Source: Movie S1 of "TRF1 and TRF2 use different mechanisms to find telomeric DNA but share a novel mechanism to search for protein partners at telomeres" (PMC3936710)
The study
The authors attach quantum dots to purified human TRF1 and TRF2 and use single-molecule fluorescence imaging to study how these proteins interact with telomeric and non-telomeric DNA. There are no cells: DNA is stretched as a "tightrope" between poly-L-lysine-coated 5 µm silica beads, away from the glass surface, and filmed by oblique-angle fluorescence without buffer flow.

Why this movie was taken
It is an example of TRF1 on phage lambda DNA, which serves as non-telomeric DNA, at 75 mM ionic strength. His-tagged TRF1 carries a red (655 nm) quantum dot, so a red spot reports the labelled protein. The DNA used for analysis was unstained, so it is probably not visible. The meaning of the green marks in the frames is not stated; they may be the scale bar or its label. Single panel, real time, about 34 s; camera rate 20 frames per second; scale bar 1 µm.

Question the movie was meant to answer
How does a single labelled TRF1 behave over time on non-telomeric DNA?

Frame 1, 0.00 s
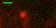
TRF1 is a shelterin protein that works as a homodimer: its TRFH domains pair two subunits, and each subunit carries a Myb-like domain that recognises the telomeric TTAGGG repeat. Phage lambda DNA lacks telomeric repeat arrays, so TRF1 can hold it only through weak, largely electrostatic contacts with the backbone and chance partial matches. Other DNA-binding proteins use such contacts to slide along the duplex by thermal motion, without ATP, as they search for their sites. This experiment asks whether TRF1 does the same: does it stay put, diffuse along the DNA or fall off? The 75 mM ionic strength should only partly screen the contacts, and without buffer flow, any sustained drift would need another explanation.

At the start, one labelled TRF1 complex is probably already bound to the unseen tightrope. The quantum dot gives a compact spot about half a micrometre across, close to the optical blur of a point source, whereas a complex free in solution would probably smear out within a 50 ms exposure. The spot marks position, not the protein's size, and cannot show how many dimers share the dot. The faint haze beside it is not clearly a second molecule. One frame cannot yet distinguish sliding from stalling.

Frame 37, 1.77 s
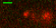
TRF1 is moving along the DNA rather than staying at one site. The complex barely moves for 0.3 s, is dark at 0.39 s and reappears by 0.49 s about 0.35 µm further on. It then wanders back and forth by 0.1–0.2 µm and ends roughly a third of a micrometre from its start. Sideways displacement stays small, suggesting that the unseen tightrope runs along the direction of travel. These uneven, reversing steps fit thermally driven one-dimensional diffusion: weak backbone contacts probably break and re-form, carrying the dimer roughly a thousand base pairs in the largest step. So few positions cannot separate continuous sliding from short hops, or rule out a contribution from DNA motion.

The spot is dark again from about 1.1 to 1.3 s and back by 1.38 s, only about 0.1 µm from its last seen position. Quantum-dot blinking explains this second gap more simply than unbinding followed by a new arrival. The first gap hides a larger shift, so identity across it is less secure. The broad, short-lived patches, including one now about 2 µm away, are probably unbound, out-of-focus dots.

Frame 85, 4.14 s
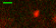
TRF1 makes a long excursion along the lambda DNA, then turns back and shuffles over a short stretch without letting go. The complex moves about 0.65 µm in the first 0.4 s, including one step of about 0.4 µm in 0.1 s, and reaches some 1.1–1.2 µm from where it began by 2.9 s. It returns by 0.2–0.3 µm by 3.05 s, then goes to and fro within about 0.35 µm, ending roughly 1.1 µm, or about 3,000 base pairs, from its start. Sideways displacement stays near 0.05 µm, and a taut tightrope should not shift this far lengthwise, so DNA motion now looks an unlikely main cause.

The outward run is long but chance can produce it, and the return means that it does not require directed transport. The later steps, up to about 0.3 µm in 0.1 s, are well above a localisation error of about 0.03 µm, so TRF1 is still mobile rather than stopped. It covers little ground because successive steps cancel. A partial match for its Myb-like domains could be keeping it nearby, but nothing here requires one.

Dimming at 2.96 s followed by recovery fits blinking. The broad patch beside TRF1 at 3.74 s is gone by 3.84 s, so it gives no evidence of a second stably bound complex.

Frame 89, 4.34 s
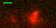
TRF1 probably stays bound to the lambda DNA while a second labelled complex passes close by in solution. The original spot shifts back by about 0.1 µm by 4.24 s, one more small move within the stretch where it has been shuffling. A much larger bright patch then appears within 0.1 s, overlapping TRF1 but centred roughly 0.7 µm to the side of its path. The compact end of the merged signal remains near TRF1's last position.

An arrival on the same tightrope should lie along that path, so an unbound quantum dot drifting near focus is the likelier source. Free diffusion could carry a nanometre-sized particle this far in one exposure, and the fainter haze nearby at 4.24 s may be the same dot approaching. Brief contact with TRF1 or a sideways swing of the DNA is possible, but the overlap shows neither binding nor TRF1–TRF1 assembly; later positions must show whether the newcomer leaves.

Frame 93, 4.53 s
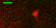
TRF1 remains on the lambda DNA, and the second labelled complex does not stay with it. Within about 0.1 s the large overlapping patch disappears, leaving one compact spot within roughly 0.1 µm of TRF1's last position. This supports the earlier reading that an unbound dot drifted through focus. The newcomer blinking off is still possible, but its quick loss and off-path position give no sign of stable TRF1–TRF1 assembly on the DNA.

The encounter neither dislodges TRF1 nor sends it out of the stretch it has occupied since about 2.6 s. Within that stretch TRF1 has kept taking steps of about 0.1 µm, so this is local shuffling rather than a fixed hold. A loose hold near a partial sequence match is possible, but a chance lull in net movement explains it as well. The spot's slight sideways stretch and changing outline are probably optical or noise, not a change in the protein's shape.

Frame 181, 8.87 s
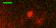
TRF1 leaves the stretch where it had been shuffling and slides in both directions, without leaving the lambda DNA. The complex stays within about 0.25 µm until 5.27 s, then moves about 0.35 µm one way by 5.46 s. It wanders there until about 6.8 s, reverses by about 0.5 µm by 7.3–7.5 s, then turns round once more and travels about 0.7 µm by 8.87 s. Sideways shifts stay near 0.05 µm.

These reversals strengthen the case for thermal diffusion over directed transport. The steps give a diffusion coefficient of about 0.05 µm²/s, and the local shuffling before 5.3 s had steps of similar size, so a change in binding is not needed to explain it. TRF1 recrosses that stretch around 8.1 s and soon leaves, so any partial match there is at most a weak, escapable hold.

A second broad patch overlaps TRF1 at 4.63 s, centred off the path, and is gone by 4.73 s, again like an unbound dot passing. The spot nearly vanishes at 5.03 s but is bright on the same line 0.1 s later, which fits blinking, as does the dimming near 7.44 s. The diffuse patches at 6.70 and 8.87 s lie off the path and are probably unbound dots.

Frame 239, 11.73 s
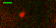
TRF1 keeps sliding on the lambda DNA, now drifting back and forth with a net shift of about 0.9 µm, roughly 2,600 base pairs, without visibly letting go. It moves in one direction in short, uneven steps by 10.79 s, slips back about 0.1 µm by 11.23 s, then advances about 0.3 µm by 11.73 s, most of it in the last 0.1–0.2 s. Sideways shifts stay near 0.05 µm, as expected for a complex confined to a taut duplex.

The steps here suggest about 0.04–0.05 µm²/s, much as before. A random walk at that rate could produce this net shift, so no motor or flow is needed. TRF1 makes no clear long pause, giving no evidence of a strong hold along this stretch.

The dimmer signal at 9.81 s probably reflects quantum-dot blinking. The spot is also dark for a moment near 10.54 s and back 0.1 s later within about 0.02 µm along the line, which makes blinking far likelier than replacement. The patch near the path's extension at 10.79 s is diffuse and soon gone, more like an unbound dot than a second DNA-bound TRF1.

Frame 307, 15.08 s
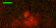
TRF1 goes back and forth over the same stretch of lambda DNA, showing how one-dimensional diffusion makes it sample the same sequence repeatedly. The complex advances about 0.5 µm by 12.86 s, returns about 0.65 µm by 13.6 s, slightly beyond its starting point, then advances about 0.65 µm by 15.08 s. It has therefore crossed most of a roughly 1,900-base-pair region three times. At the second turn it lingers within about 0.2 µm from 13.5 to 14.4 s, and from 13.9 s it barely moves for about half a second. That could be a brief, weak hold at a partial match for the Myb-like domains, but random walks often stay this quiet. The crossings themselves show no clear stop, so most of the region contains no strong hold.

The steps suggest about 0.07 µm²/s, close to the earlier rates. Sideways shifts stay near 0.05 µm. The spot fades out near 12.5 s and returns on the same line about 0.1 µm away, which fits blinking. The spot's repeated slant runs oblique to its path, so optical distortion now seems likelier than noise or DNA fluctuation. The broad patches from 14.54 s lie mostly off the path, probably unbound dots out of focus, and TRF1 keeps sliding beside them.

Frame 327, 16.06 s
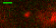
TRF1 keeps moving on the lambda DNA but makes almost no net progress: it spends about a second within a span of roughly 0.35 µm, or about 1,000 base pairs, and ends about 0.1 µm from where it began. It advances about 0.1 µm by 15.18 s, slips back almost 0.3 µm by 15.28 s, recovers by 15.57 s, then steps to and fro by about 0.1 µm.

These steps are well above localisation error and as large as those made while TRF1 was covering more ground. Forward and backward moves simply cancel, as they often do in a random walk, so this second gives no sign of a tighter hold or a partial match for the Myb-like domains.

Diffuse patches about 1 µm away at 15.57 s and 2.5–3 µm away at 15.72 and 16.06 s lie near the path's extension, but the first two soon vanish and none sharpens into a compact spot, so unbound dots remain likelier than new DNA-bound TRF1.

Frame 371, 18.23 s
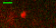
TRF1 slides to and fro over a wider stretch, still held on the lambda DNA. The complex shifts back about 0.2 µm by 16.3 s, returns by 16.46 s and slips back again by 16.75 s. It then moves almost 0.6 µm the opposite way by 17.34 s, roughly 1,700 base pairs, before reversing and travelling about 0.75 µm by 18.23 s. It ends about 0.4 µm from its 16.06 s position, with sideways shifts of about 0.05 µm or less.

TRF1 crosses the stretch it had been covering around 15–16 s in both directions without a clear stop there. This fits a chance lull in net progress over a lasting hold at a partial match. The steps suggest about 0.07–0.09 µm²/s, so TRF1's mobility has not clearly changed.

At 17.89 s the spot dims but lies between its neighbouring positions, fitting blinking rather than unbinding. The broad patch about 2.7 µm away at 16.41 s lies near the DNA's line but is gone by 16.80 s. It was probably an unbound dot, though brief contact with the DNA is possible.

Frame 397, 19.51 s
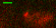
TRF1 keeps diffusing on the lambda DNA with only a modest net shift. It moves back and forth, reaching about 0.1 µm behind its 18.23 s position at 18.53 s, then advances about 0.4 µm by 19.07 s. It continues with to-and-fro steps of 0.1–0.15 µm and ends about 0.3 µm, or some 1,000 base pairs, from its 18.23 s position, with sideways shifts below 0.1 µm.

Steps from one moment to the next are as large as before, about 0.1 µm in 0.1 s, which corresponds to roughly 0.07 µm²/s. TRF1 therefore has not slowed or stopped at a partial match for its Myb-like domains; its moves partly cancel.

Diffuse patches come and go 1–2.5 µm away, and by 19.51 s one stretches almost to TRF1. They stay blurred, are centred mostly beside the path and are largely gone around 19.07 s, so out-of-focus unbound dots are likelier than new DNA-bound TRF1. TRF1 shows no clear response to them.

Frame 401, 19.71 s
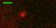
TRF1 makes a quick run of about 0.4 µm along the lambda DNA, or roughly 1,200 base pairs, without visibly letting go. The complex covers about 0.15 µm by 19.61 s and another 0.25 µm by the end, with sideways displacement below 0.1 µm.

Diffusion at about 0.07 µm²/s gives a typical movement of almost 0.2 µm in this time, so the run is large, but within what chance should produce now and then in a walk this long. It needs no push and no change in how TRF1 grips the duplex.

The dimmer signal at 19.61 s lies between the neighbouring positions, fitting blinking. The broad haze has almost gone by then, supporting unbound dots drifting through, with no sign that they pushed TRF1 along.

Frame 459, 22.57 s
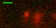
TRF1 keeps diffusing along the lambda DNA. The complex advances about 0.75 µm by 20.4 s, reaches its farthest point in this interval near 21.2 s, turns back about 0.65 µm by 21.7 s, then creeps forward about 0.3 µm by 22.57 s. It ends some 0.4 µm, or roughly 1,200 base pairs, from its start. Sideways shifts stay below 0.1 µm, and the steps suggest about 0.07–0.1 µm²/s, so its mobility has not clearly changed.

The spot vanishes at about 20.6 s and is faintly back on the same line by 20.9 s, less than 0.1 µm from where it was last seen at 20.5 s. Such a close return makes blinking much likelier than unbinding and replacement, although identity across the gap is not proven. Blurred patches come and go during the dark period, one more than 1 µm away, and none stays on the path, so they are probably unbound dots.

A signal near the DNA's extension, about 3 µm away, appears at 21.14 s, brightens by 22.08 s and is faint at 22.57 s. A second DNA-bound TRF1 is possible, but the field edge cuts it off.

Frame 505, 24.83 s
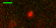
TRF1 wanders over one short stretch of lambda DNA for just over a second, then slides on without letting go. The complex slips back about 0.25 µm by 22.77 s, returns to its starting point by 23.16 s and retreats again by 23.4 s, where it stays within about 0.1 µm until 23.70 s. It then moves roughly 0.3 µm by 24.10 s and another 0.2 µm in smaller steps. It ends about 0.4 µm, or some 1,200 base pairs, from its start, with sideways shifts of 0.05 µm or less.

The to-and-fro moves are well above localisation error, so TRF1 is not fixed at one site. The steps suggest roughly 0.03–0.04 µm²/s, somewhat below the usual rate but within the scatter expected from so few steps. A weak partial match for its Myb-like domains is therefore not needed. Dimming at 23.70 s fits blinking.

The haze beside TRF1 has gone by 23.70 s, before the largest step, so there is no sign that it drove the movement. The signal near the DNA's extension is cut off by the field edge at 23.31 s and absent there by 23.70 s, which weakens the case for a second stably bound TRF1.

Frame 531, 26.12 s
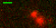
TRF1 keeps diffusing on the lambda DNA, in short steps that include a reversal. The complex shifts forward about 0.15 µm by 25.03 s, holds there, and moves a similar distance by 25.48 s. It slips back by 25.67 s, then advances about 0.25 µm in all by 26.12 s. It ends some 0.4 µm, or roughly 1,100 base pairs, from its start. Sideways shifts stay below 0.1 µm, and the steps suggest about 0.03–0.04 µm²/s, close to the previous stretch, with no clear long stall.

The spot is dim at 25.03 s and from 25.48 to 25.67 s but stays on the same line, fitting blinking during part of each exposure rather than unbinding. At 25.92 s it is bright and somewhat larger, which could be full recovery or a second dot briefly overlapping it.

By 26.12 s a broad patch lies about 0.9 µm away, some 0.7 µm off the path. As at 4.34 s, this is probably an unbound complex passing by, with no sign that TRF1 is displaced.

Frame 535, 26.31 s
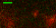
TRF1 stays on the lambda DNA as the passing complex leaves, which again fits a chance encounter in solution rather than assembly on the DNA. The broad patch is gone by 26.17 s, within about one exposure, while TRF1 remains compact and bright. TRF1 shifts almost 0.2 µm along its line by then, roughly 500 base pairs, and only about 0.05 µm back by 26.31 s, which is within localisation error. The first step is large for 50 ms but possible at the earlier diffusion rates once that error is included. Its coincidence with the patch's departure does not show that contact pushed TRF1.

By 26.31 s the spot is much dimmer but hardly displaced. The quantum dot is probably blinking off for part of the exposure; unbinding during it is also possible, so only a return on this line would favour continued binding. New diffuse patches lie about 1.7 and 2.8 µm away, well off the path, and are probably more unbound dots.

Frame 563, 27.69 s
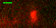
TRF1 stayed bound through the dim spell and shuffled over one short stretch of lambda DNA. The dot is nearly dark at 26.41 s, is back by 26.5 s within about 0.05 µm along the same line and is bright again by 26.8 s. It goes dark once more at 26.90 s and returns by 27.0 s within about 0.1 µm. Such close returns favour blinking over unbinding, although identity through any dark exposure is not proven.

From 26.31 to 27.45 s, the complex stays within about 0.2 µm, or roughly 600 base pairs. It still takes steps of 0.1–0.2 µm in alternating directions, which exceed localisation error, so it is not rigidly fixed. A weak hold by its Myb-like domains is possible, but a random walk at the usual rate often produces a second this quiet.

By 27.69 s, TRF1 seems to have moved about 0.15–0.2 µm. A dimmer lobe now overlaps it about 0.6 µm off the path, probably an unbound complex passing near focus. The overlap makes that step less certain and does not establish TRF1–TRF1 assembly.

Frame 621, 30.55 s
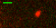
TRF1 keeps diffusing along the lambda DNA, shuffling over one stretch before a fast forward run, and is seen on the same line throughout. The complex shifts back about 0.15 µm by 28.19 s, steps to and fro by 0.1–0.2 µm, then advances to about 0.35 µm from there by 29.07 s. It has slipped most of the way back by 29.5 s and wanders within about 0.2 µm until 30.2 s. It then slides forward about 0.6 µm in 0.4 s. It ends roughly 0.5 µm, or some 1,400 base pairs, from its start, with sideways shifts of about 0.05 µm.

The steps suggest about 0.05–0.06 µm²/s, within the earlier range. TRF1 covers little ground until 30.2 s because its moves cancel, not because it stops, so a partial match for the Myb-like domains is not needed.

The off-path lobe of 27.69 s does not settle beside TRF1. Another bright patch lies off the path at 28.09 s and is gone 0.1 s later, leaving one compact spot, which again fits passing unbound complexes rather than stable assembly. Dimming near 30.1 s, followed by recovery on the same line, fits blinking.

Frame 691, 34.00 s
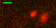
TRF1 ends the movie still diffusing on the lambda DNA. The complex moves about 0.5 µm one way by about 30.9 s, stays near that farthest point until 31.5 s, returns about 0.4 µm by 31.8 s and lingers within about 0.1 µm until 32.4 s. It then drifts back some 0.65 µm by 33.41 s and finally wanders within about 0.15 µm. It ends roughly 0.5 µm, or 1,500 base pairs, from its 30.55 s position. Sideways shifts stay below 0.1 µm, and the steps suggest about 0.05 µm²/s, within the range seen all along.

The spot blinks out at 31.04, 31.3 and 32.3 s, and each time it is back within about 0.1 s and within about 0.03 µm along the line. A new arrival would be unlikely to land so precisely, so these returns strongly favour blinking of one bound dot.

A diffuse patch at 34.00 s lies about 0.45 µm off the path, probably another unbound complex, although its departure cannot be checked.

Overall, one TRF1 complex probably stayed bound for about 34 s, reversing often, with no pause longer or calmer than a steady random walk would give. Weak, mobile contacts without a lasting hold explain this best.

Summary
TRF1 works as a homodimer whose Myb-like domains recognise telomeric repeats. On lambda DNA, which lacks repeat arrays, it is probably held by weak, mobile contacts. Simulations of TRF DNA-binding domains suggest a loosely bound state, anchored by a flexible linker, that could diffuse along the duplex (PMC3935891). One labelled complex slides back and forth along the unseen tightrope with little sideways displacement. It makes a long excursion by about 2.9 s, shuffles within about 0.35 µm until about 5.3 s, then reverses repeatedly. From 11.7 to 15.1 s it crosses a stretch of roughly 1,900 base pairs three times, and by 18.23 s it is back near its starting point. It reaches its farthest point, about 2.1 µm from the start, near 31 s and ends about 1.1 µm away. Overall it explores about 2.4 µm, or some 7,000 base pairs. Its mean squared displacement grows linearly with time at about 0.07 µm²/s, and successive steps are uncorrelated, as expected for thermal diffusion without a motor. Brief losses of signal probably reflect quantum-dot blinking, while blurred patches are probably unbound complexes passing near focus.

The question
The movie answers this partly, but well for one complex: on non-telomeric DNA, TRF1 moves in both directions by one-dimensional diffusion and probably stays bound for about 34 s. The displacements at 0.00, 8.87, 18.23, 26.12 and 34.00 s show movement away, back and away again along one line. No quiet spell, including 2.6–5.3 s, is clearly calmer than a steady random walk would give, and TRF1 keeps taking steps of about 0.1 µm within it. Stops shorter than about half a second could be missed. In the study's companion movie of TRF1 on telomeric-repeat DNA, at higher ionic strength, the complexes instead stay almost fixed for over a minute, which shows what a real hold looks like. Most dark gaps end within about 0.1 µm of where TRF1 was last seen, which supports one continuing complex. The gap at 0.39 s hides a larger shift, and identity is never strictly proven. One molecule cannot establish typical behaviour, the true bound lifetime or how many dimers share the dot.

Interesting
1. TRF1 may not follow the helix strictly. Carrying a dot of about 8–10 nm effective radius around the DNA should limit diffusion to roughly 0.02–0.04 µm²/s, against about 0.07 here (chance range about 0.05–0.09). Short hops or loosely coupled sliding could explain this. Confidence is low, because an effective radius near 7 nm would raise the limit to about 0.08. Test: vary dot size and ionic strength; hopping should speed up with salt.

2. One mobile state seems enough for the whole movie: step sizes follow a single bell-shaped distribution, with no clear switch to a held state. TRF1 may therefore read past partial matches in the loose state without engaging its recognition helix. Confidence is moderate for this molecule. Test: track many complexes on orientation-marked lambda DNA, compare dwell maps with sequence, and repeat with linker and Myb-domain mutants.

3. Nearby complexes, for example at 4.34, 4.63 and 26.12 s, leave within about 0.1 s without stable assembly, so bound TRF1 may recruit others poorly on this DNA. On telomeric DNA, by contrast, TRF1 dimers can bridge distant sites for about 20 s (PMC7826288). Confidence is low, since depth and actual contact are unknown. Test: two-colour TRF1 on lambda and telomeric DNA.

